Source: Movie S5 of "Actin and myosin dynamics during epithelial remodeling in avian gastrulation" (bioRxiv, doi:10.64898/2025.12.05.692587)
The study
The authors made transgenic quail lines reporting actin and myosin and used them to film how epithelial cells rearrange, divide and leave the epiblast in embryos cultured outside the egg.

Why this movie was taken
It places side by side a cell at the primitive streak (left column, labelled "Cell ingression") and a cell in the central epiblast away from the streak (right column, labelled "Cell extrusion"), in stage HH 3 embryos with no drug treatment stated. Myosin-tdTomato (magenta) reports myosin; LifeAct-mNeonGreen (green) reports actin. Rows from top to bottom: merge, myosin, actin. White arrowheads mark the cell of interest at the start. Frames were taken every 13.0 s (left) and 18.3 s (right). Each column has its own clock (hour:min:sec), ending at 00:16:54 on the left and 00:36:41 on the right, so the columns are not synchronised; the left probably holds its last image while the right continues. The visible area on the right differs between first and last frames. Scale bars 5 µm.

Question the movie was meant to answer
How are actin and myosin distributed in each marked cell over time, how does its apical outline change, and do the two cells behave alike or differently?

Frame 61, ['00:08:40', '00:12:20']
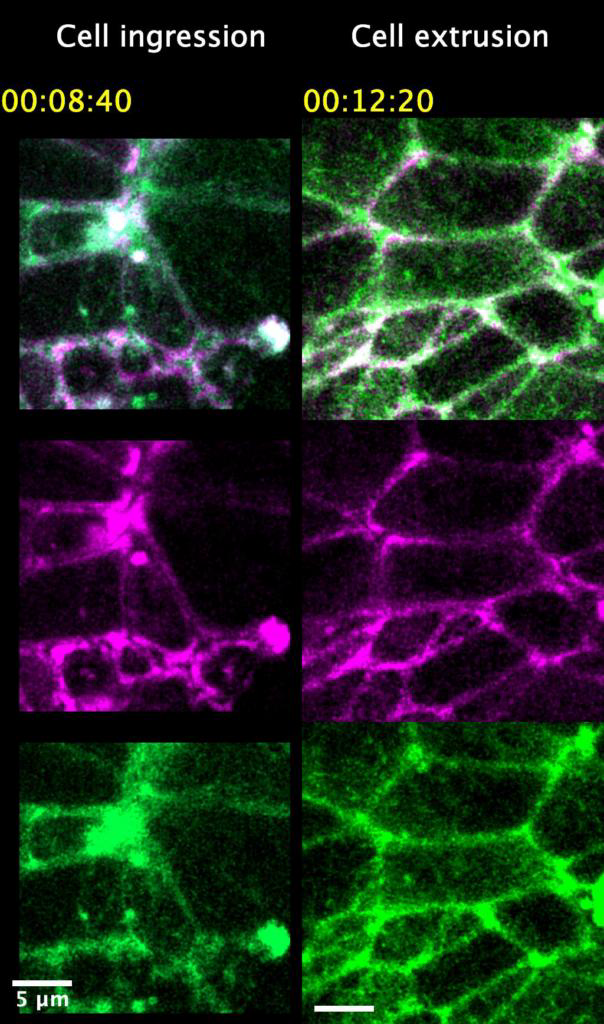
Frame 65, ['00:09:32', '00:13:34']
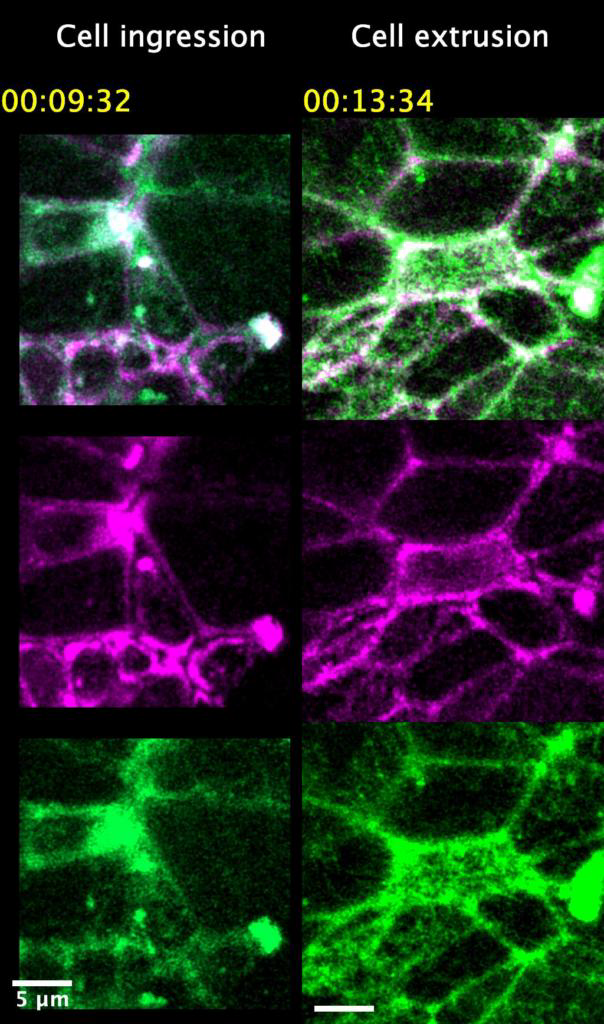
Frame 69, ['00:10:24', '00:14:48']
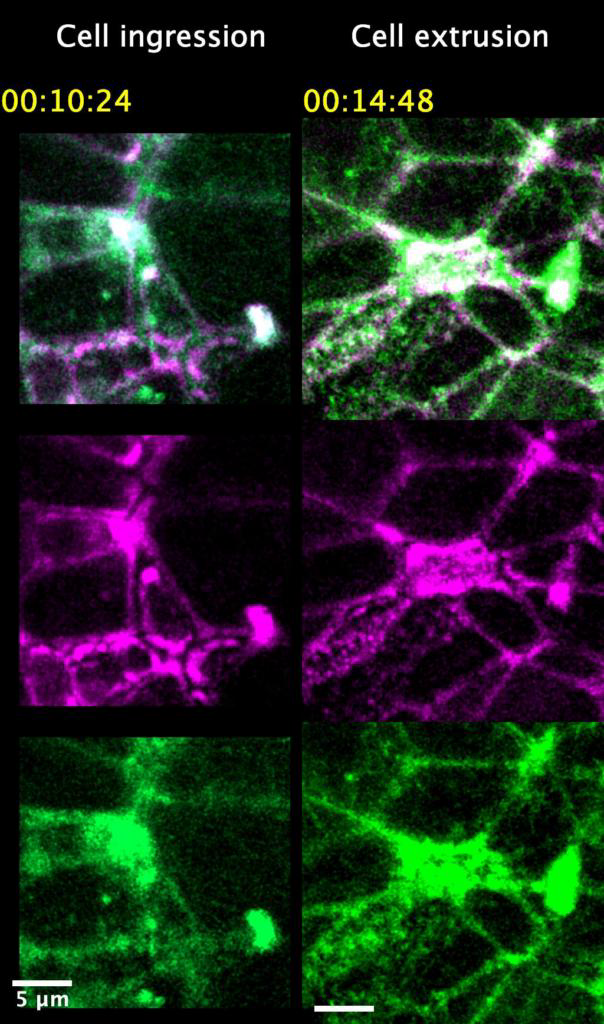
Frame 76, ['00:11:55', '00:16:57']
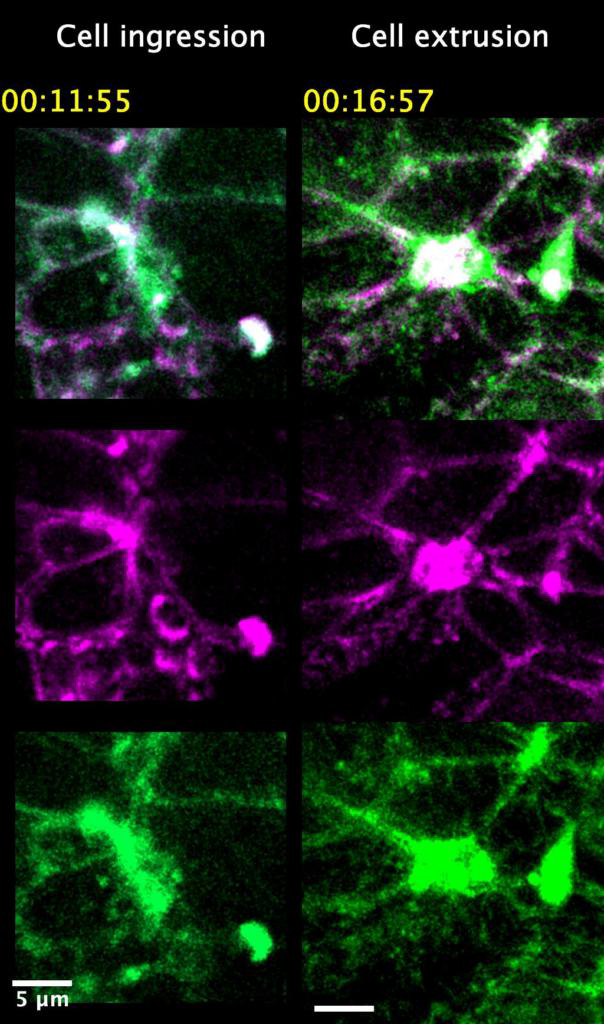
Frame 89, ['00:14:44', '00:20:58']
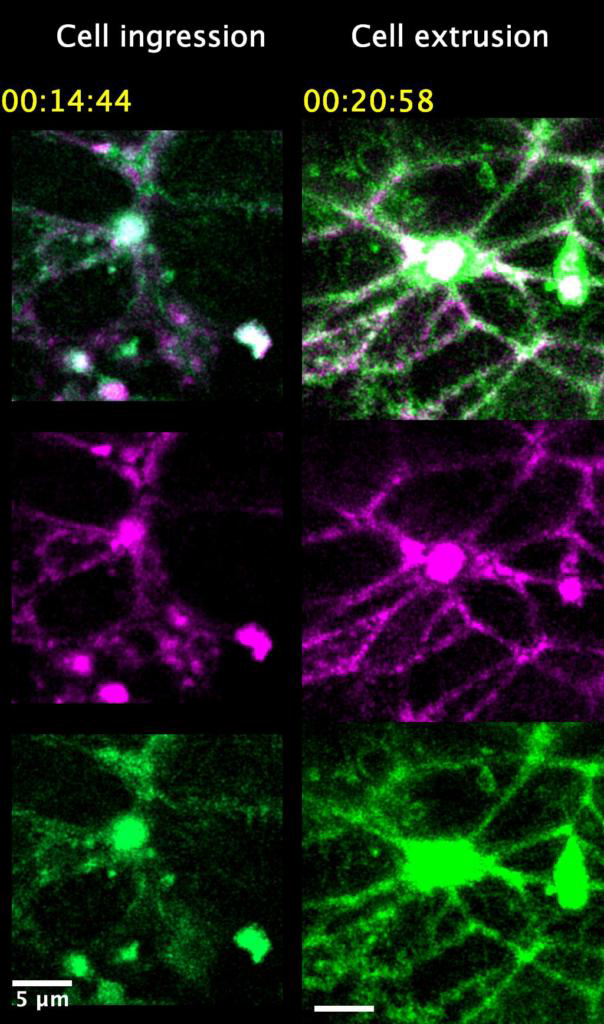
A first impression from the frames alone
The contractile rim draws in away from the neighbour's border instead of pulling that border with it. Seen: from about 08:40 one border becomes two roughly parallel myosin lines. The inner line strengthens and moves inward, leaving a gap of more than 1 µm, while the outer line lags. Established: in adhesive apical constriction, junctional contraction usually moves both cells' borders together. Inference: at the streak, myosin may uncouple from the junction before closure, as an early step of EMT. The cell could then close inside its old outline while slack membrane or a neighbour's overlap covers the gap. Alternatives are a sloping lateral membrane seen in one plane, or a rim that has already dropped below the junction.

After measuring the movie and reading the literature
Ingressing cell's myosin ring pulls away from neighbour
As one cell leaves the surface at the quail primitive streak, its myosin ring draws inward and separates from the neighbour's myosin edge; this is real in that cell, but the authors already show and discuss such gaps, and paired myosin edges are common at streak borders.

The claim most worth having, that myosin uncouples from the junction as an early EMT step, could not be tested: none of the movies opened has ZO-1 or cadherin, and Movie S5 has no membrane marker or depth.

What is seen, in one cell: the left border of the marked streak cell becomes two myosin lines. At frames 54-58 it is one band about 1.5 µm wide; from frame 62 two lines are resolved, 0.95 µm apart, and they are 1.9 µm apart ten frames (130 s) later. The inner line moves at about 0.64 µm/min from its endpoints, the outer at about 0.2, and the opposite border hardly moves. The inner line more than doubles in brightness while the panel dims. Drift, splices and display scaling do not produce this.

Part of the effect is ordinary anatomy. At streak borders each cell has its own myosin cortex and the imaging resolves the pair; the authors say so, and Movie S3 shows paired lines in a T1 movie. The band before the split is wide enough to hold two lines, and actin is already double at frame 54. A separation of about 1 µm need not mean anything has come apart; the later widening is the real event.

Movie S4, with a membrane label, is the best available test. A membrane line lies between the two myosin lines in both cells measured. In one of the two, the membrane stays 2-5 px from the outer line from frame 30 while its distance to the inner ring rises from 0.4 to 0.9 µm. Against this reading: the other cell keeps a steady doublet of about 1 µm; the widening cell's two-line spacing grows only modestly and the membrane distance stops growing at frame 75; and a weaker membrane shoulder accompanies the ring. Retraction of the ring from its membrane is therefore likely (about 60%), not shown, and a depth effect remains open.

In Movie S5 LifeAct goes with the inner line and then fills the gap at frames 74-80. Blebs, ruffles or a neighbour's protrusion would all do this.

The paper already contains the finding. Fig. 3B is this cell, 3B' draws the ring inside its neighbours' outlines, and 3C plots the inner line leaving the border. The text says constriction 'often created gaps', coincident with blebbing, and attributes them to cortex-membrane detachment. Slippage between myosin and cell borders is also known in worm gastrulation, in medial flows. The new part is a gap width and speed for one cell and membrane positions in two. Supplementary figures were not viewed as images.

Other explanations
1. Ring dropped below the junction, or a sloping lateral wall seen in projection (about 30% for the widening, may coexist). For: maximum projection is stated for the area measurements; bottom-of-field cells change appearance from frame 72; inner membrane shoulder in S4. Against: a membrane line between two myosin lines does not fit one obliquely cut line; the inner line moves steadily and brightens. No xz view of this cell.
2. Myosin uncoupled from adherens/tight junctions as an early EMT step, junction left on the outer line (about 10%). For: main membrane peak stays near the outer line in 1 of 2 S4 cells. Against: 0 movies opened carry a junction marker; the authors' cortex-membrane detachment fits the same data; the split on this side comes late.
3. Drift, bleaching, display gain or splice: rejected (under 1%).

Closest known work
Nearest: the source preprint (opened): same cell, same gap, explained as cortex-membrane detachment. Left as new: only my gap width and speed in one cell, and membrane positions in two S4 cells.
PMC10081768 (opened, passages): C. elegans gastrulation; actomyosin moves inward while junctions or membrane lag (slippage), later coupled. Differs: medial flows, not a circumferential belt.
PMC10171865 (opened, passages): mouse streak ingression with ZO-1 and membrane reporters, ratchet-like constriction. No ring/border split in the passages read.
PMC5653239 (opened, passages): chick neuronal apical abscission, actin cable constriction with junction disassembly; different tissue, tip shed.
PMC13121753 (opened, passages): quail junctional neural tube ingression with cortical LifeAct build-up; no gap in the passages read.

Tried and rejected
Whole-field drift; duplicate or spliced frames in 52-85; display gain; a fixed colour-channel shift in S4. Split as unique to ingression: rejected, S3 shows paired lines in a T1 movie. The automatic inner-line fit (0.38 µm/min) was spoiled by frame 61; endpoints used instead. Extruding-cell column as control: one strong peak at frames 60 and 64, but second peaks 30 and 53 px away at frames 40 and 50 of unknown origin; one border only, so a weak control. S4 frame 85 repeats frame 75 (a pause in the movie) and is not independent.

